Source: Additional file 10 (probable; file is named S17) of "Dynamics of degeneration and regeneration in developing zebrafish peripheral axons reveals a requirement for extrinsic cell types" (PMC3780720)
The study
The authors cut the posterior lateral line (pLL) nerve of living, anaesthetised 3-day-old zebrafish larvae with a two-photon laser, film the axons afterwards, and test the influence of Schwann cells, leukocytes and neuromast cells.

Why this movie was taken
To follow the cut nerve in a larva without Schwann cells. If the match is right, it is a neuroD::GFP larva treated with AG1478, an ErbB inhibitor that prevents Schwann cell development. Single greyscale panel: GFP labels the pLL axons; other bright objects are not identified by the paper. Each frame is a projection of a confocal stack, 20 min apart according to that caption (78 to 96 hours postfertilization). There are 28 frames, with no printed clock or scale bar.

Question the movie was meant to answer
What do the pLL axons do over time after the cut under this treatment, and what paths do any growing axons take?

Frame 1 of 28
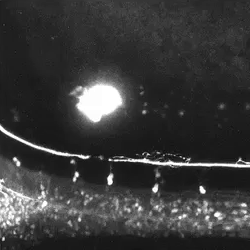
The posterior lateral line nerve has just been severed. Its sensory axons run from a ganglion behind the ear along the flank to the neuromasts, whose hair cells detect water movement; the axons carry those signals to the hindbrain. Schwann cells normally accompany the nerve, so if this is the AG1478-treated larva, the film tests how axons degenerate and regrow without that support. Schwann cells are unlabelled, so their absence cannot be checked here.

The head probably lies where the nerve curves away, with the dorsal side down: the paired cell clusters repeating beside the nerve look like dorsal root ganglia, and the crowded band beyond them like spinal cord. The saturated mass on the opposite side may be the pancreatic islet, which other work shows expresses neuroD.

The presumed proximal stump, still joined to its cell bodies, ends abruptly. Only faint remnants occupy the short gap, and no continuous axon bridges it. The distal segment has lost its supply from the cell bodies but remains mostly continuous and GFP-filled, so it has not yet broken down. Fine, beaded fibres stray from its main bundle; loose fasciculation without Schwann cells could explain them, but local branching or early degeneration remains possible.

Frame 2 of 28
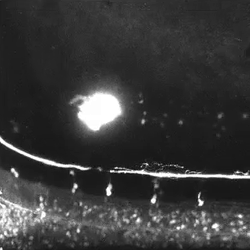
The cut axons are still in the lag that precedes both breakdown and regrowth. The distal segment stays continuous and GFP-filled about 20 minutes on, consistent with the latent phase of Wallerian degeneration, when severed axons still hold their cytoskeleton together. The proximal stump ends in a slightly finer taper but has not advanced measurably into the gap, where the same faint remnant persists. The whole larva has shifted a little, so the nerve's displacement is not growth.

The fine fibres beside the distal nerve are more changeable than the bundle. Their main beaded arch persists, but the short loop at its tailward foot has gone, and a low fibre now runs close alongside the nerve just farther tailward; another small peak beyond it has flattened. These are probably motile or relaxing side branches of the severed axons, though early pruning could look similar.

One presumed dorsal root ganglion cell now shows a thin process pointing toward the nerve, perhaps a new extension or one newly in focus.

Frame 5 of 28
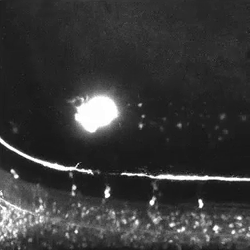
Both responses to the cut have now begun: the distal axons are breaking down and the proximal stump is sprouting. The fine, beaded fibres beside the distal nerve stay intact for about 20 minutes, then break into dots and almost vanish within the next 40. This makes degeneration a better explanation than my earlier suggestion of motile or relaxing branches. The cut end of the distal bundle then thins and recedes tailward by about a quarter of the spacing between ganglia, leaving a faint row of specks, so it is probably fragmenting rather than simply retracting. Most of the bundle remains continuous. The loss beside the cut is probably acute axonal degeneration, a local response to injury: in an untreated larva of the same study the cut end recedes in the same way within two hours while the rest of the bundle holds. The side fibres lie too far away for that and may be the first axons to end their latent phase, which in other neurons happens when loss of NMNAT2 activates SARM1 (PMC7611775).

The proximal axons, still supplied by their cell bodies, advance slightly toward the gap and end in a frayed, forked tip. Behind it, a short sprout emerges from the shaft, heads ventrally off the nerve's path and persists. No axon has crossed the gap. The dorsal root ganglion process did not persist.

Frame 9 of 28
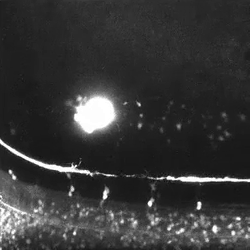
The proximal axons have entered the gap while the distal axons fragment ahead of them. For about 40 minutes the stump only reshapes its frayed tip. Within the next 20 it sends a thin, continuous process about a third of the spacing between neighbouring ganglia, then advances little more. This sprout keeps to the old nerve line, perhaps guided by remaining matrix or axon debris. Only specks separate it from the distal nerve, so bridging is not shown.

Breakdown of the distal nerve spreads tailward from the cut. Its end turns into a beaded row, much of which then fades, and the thick bundle now begins roughly one ganglion spacing farther away. Phagocytes are probably clearing the fragments, though none are labelled. This strengthens the case for fragmentation over retraction.

The ventral sprout branches, lengthens into a single process, then becomes several short branches with a broken-looking longer one. Such turnover suggests exploration without stable support, but missing Schwann cells cannot be shown to cause it.

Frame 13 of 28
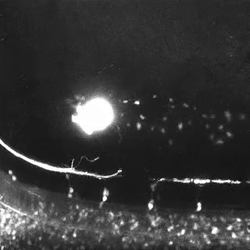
The severed distal axons pass from local fraying near the cut into fragmentation along the visible nerve. The bundle first thins and becomes uneven, still connected, then within about 20 minutes cracks at several points, near the cut and far tailward. In the next 20 the gaps at both ends widen, while the middle, rather more than one ganglion spacing long, is still a row of large, almost touching pieces. Breakdown therefore does not simply spread from the cut. In a single labelled axon filmed in the same study, beading starts at the tail side and runs headward, so the tailward gaps here may be such waves arriving in some axons. Staggered timing among many axons could also keep the middle together longest.

The proximal sprout thickens, perhaps as more axons join it or more cytoplasm enters, but gains little ground. As the specks ahead of it fade, its tip bends ventrally off the old nerve line, leaving a shorter twig behind. Losing a debris or matrix track could explain the turn, though timing alone cannot show this. The sprout further back extends a long, wavy process tailward within about 20 minutes, then stalls, so regrowth is active but poorly aligned. A faint thread also appears beyond the islet and lengthens tailward. No link to the cut nerve is visible, so it may belong to other neurons. The gap remains unbridged.

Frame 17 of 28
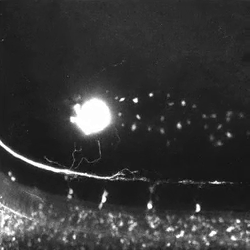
The regenerating axons have split into competing branches, and the one along the old nerve line is now nearly across the gap. The short twig left behind when the tip bent ventrally lengthens first, then multiplies into a loose, beaded spray and advances tailward to the edge of the degenerating distal nerve. The ventral branch arches and turns tailward too. This weakens my idea that losing a debris track turned the axons away: regrowth follows that line after the visible specks had faded, so matrix or other unlabelled cues probably remain.

The distal bundle thins into sparse fragments, probably through continued breakdown and phagocytic clearance. A faint process from the nearby presumed dorsal root ganglion persists where it meets the nerve line, but contact with the sprout is unresolved.

The sprouts further back lengthen abruptly within about 20 minutes, mostly ventrally, while another runs headward. Growth is vigorous but poorly bundled, consistent with missing Schwann cells, though not proof.

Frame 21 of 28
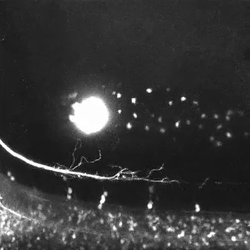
The leading regenerating axons now grow past the gap into territory the severed nerve occupied, following its line for about two-thirds of a ganglion spacing. They advance in bursts: a quick step within 20 minutes, about 40 minutes of near-stall while the tip swells, probably as a growth cone gathers membrane and microtubules, then another quick step with new twigs. The distal nerve ahead meanwhile fades from bright fragments to a few specks, so this is regrowth through cleared tissue, with no sign of fusion to the old axons. One oblique process crossing the nerve line by the next ganglion behaves differently: it persists and lengthens slightly while the fragments around it vanish. It may be a ganglion cell's fibre or a phagocyte loaded with debris rather than an inert remnant.

Off-line growth is less rewarding. A new branch arises near the tip and extends ventrally and tailward, and the earlier arched branch tangles without advancing. Further back, the headward sprout disappears and the longest ventral one shortens, while its neighbour lengthens. This suggests that the old path favours sustained growth, even if Schwann cells are missing.

The process I described from the ganglion loses its link along the nerve line, so that part may have been axon debris.

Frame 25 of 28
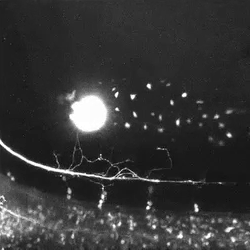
The regenerating axons have just passed another ganglion and are consolidating into a bundle along the old nerve line. The clearly continuous part gains about half a ganglion spacing, nearly all in the first 40 minutes; over the next 40 its front holds while the shaft brightens. A thinner, interrupted thread runs farther tailward; old fragments lay there, so the true front is uncertain. Behind it the shaft smooths and thickens, probably as follower axons join the leaders.

Part of that thickening may come from the arched branch, whose tangle resolves into loops that rejoin the nerve line. This corrects my view that it was unproductive.

Off-line growth also persists, weakening my claim that only the old path sustains it. The branch near the tip extends tailward, turns ventrally, then hooks headward. One ventral sprout forks: its new arm converges with its neighbour near the presumed islet, while its older arm meets a branch from the arch; contact or overlap is unresolved at both places. Another ventral sprout rises just headward of them. A new dorsal sprout reaches a presumed ganglion and forks. These wandering paths fit absent Schwann cells: elongation continues, but confinement to the nerve is poor.

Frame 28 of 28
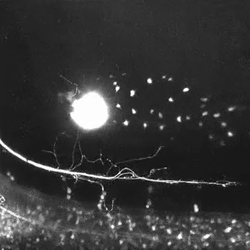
The regenerating axons extend and thicken along the old nerve line, while their off-line branches keep exploring and pruning. The faint thread beyond the bundle fills into a continuous shaft about two-thirds of a ganglion spacing farther tailward and ends in fine twigs. This suggests the thread was mostly leading axon rather than debris, with followers probably joining it.

The hooked branch loses its hook, then withdraws step by step along its own path to a short, kinked remnant. The apparent link between the ventral sprouts and the arch's branch beads and parts, so they had not stably joined. Yet another branch shoots tailward within about 20 minutes, frays, then turns ventrally, and the headmost ventral sprout more than doubles in length and adds a side arm. The dorsal sprout passes its ganglion, reaches the spinal cord's edge and doubles back. A new process emerges beyond the islet; its origin is hidden by glare.

In the last frame a narrow transverse notch interrupts the proximal nerve, headward of all the sprouts. It could be a fresh injury or an imaging fault, and there is no later frame to tell.

Axons can therefore bridge the gap and follow the old route while many stray. That fits absent Schwann cells weakening confinement more than growth, but an untreated comparison is needed.

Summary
The lateral line's sensory axons depend on cell bodies in a ganglion behind the ear, so cutting the nerve dooms the distal segment but leaves the proximal stump able to regrow. Times assume 20 min per frame, giving 9 h; the caption's 78–96 h span would need about 40 min per frame and would double them. Growth speed favours 20 min: the front covers almost two ganglion spacings between frames 17 and 28, roughly 0.75–0.8 µm/min if a spacing is 84–91 µm as in another larva of the study, close to the 0.8 µm/min reported elsewhere for these axons without Schwann cells (PMC4214607).

The distal axons stayed intact at first. Their fine side fibres had broken up by 80 min, and the exposed cut end receded, probably by acute axonal degeneration. Just before 4 h the bundle cracked at several points. Gaps widened from both ends of its visible stretch, the middle lasted longest, and few remnants were left by 6 h 40 min. Unlabelled phagocytes probably cleared the debris.

The stump sprouted by 80 min and entered the gap by 2 h 40 min. It nearly crossed by 5 h 20 min and by 6 h 40 min was growing through cleared tissue. By 9 h a thickened bundle had advanced about three ganglion spacings along the old route, while other branches strayed ventrally and dorsally, several of them pruning. A notch in the proximal nerve in the last frame is unexplained.

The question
The movie answers the descriptive question clearly. The distal axons degenerate (frames 4–21), while the proximal axons sprout, cross the gap and regrow without visibly fusing to the old segment (frames 4–28). The main bundle follows the old nerve line. Many branches leave it: ventrally toward the presumed islet, tailward in parallel, or dorsally past a presumed ganglion to the spinal cord's edge before doubling back (frames 4–28).

It only partly answers what the treatment does. In other work, larvae deprived of Schwann cells with AG1478 regrow axons that stray and retract at normal speed (PMC4214607), which matches. But axons also leave the path in this study's leo1-mutant and copper-treated larvae, so straying alone does not identify the treatment. Schwann cell absence is not shown, the movie's identity is unsure and no untreated larva was followed through regrowth here. Reaching neuromasts and recovering function are not shown.

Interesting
1. The dorsal sprout runs along a presumed ganglion and turns back at the spinal cord's edge (frames 24–28). The ganglion or its processes may offer a path and the cord's boundary may repel growth. Confidence is low, with one example in a projection. Depth-resolved imaging of more larvae, with and without ganglion ablation, would test this.

2. The arched branch rejoins the nerve line as loops (frames 21–28), so axon-to-axon adhesion may partly restore bundling. A leo1-mutant larva shows a similar loop rejoining its regrowing bundle, so this is not special to one treatment. The loops are clear; adhesion is a guess. Labelling single axons and blocking adhesion molecules such as NCAM or L1 would test it.

3. Scattered labelled cells tailward of the presumed islet brighten and roughly double in detected number, from 13 to about 26, mostly by frame 17, while focus on the spinal cord stays steady. The leo1-mutant larva shows a similar rise, so normal gut development is likelier than an effect of the drug. They may be enteroendocrine cells switching on the reporter; enteric neurons also express neurod1 (PMC7457809). Confidence is moderate for the increase and low for identity. Hormone and neuronal staining, and filming uncut larvae, would test it.

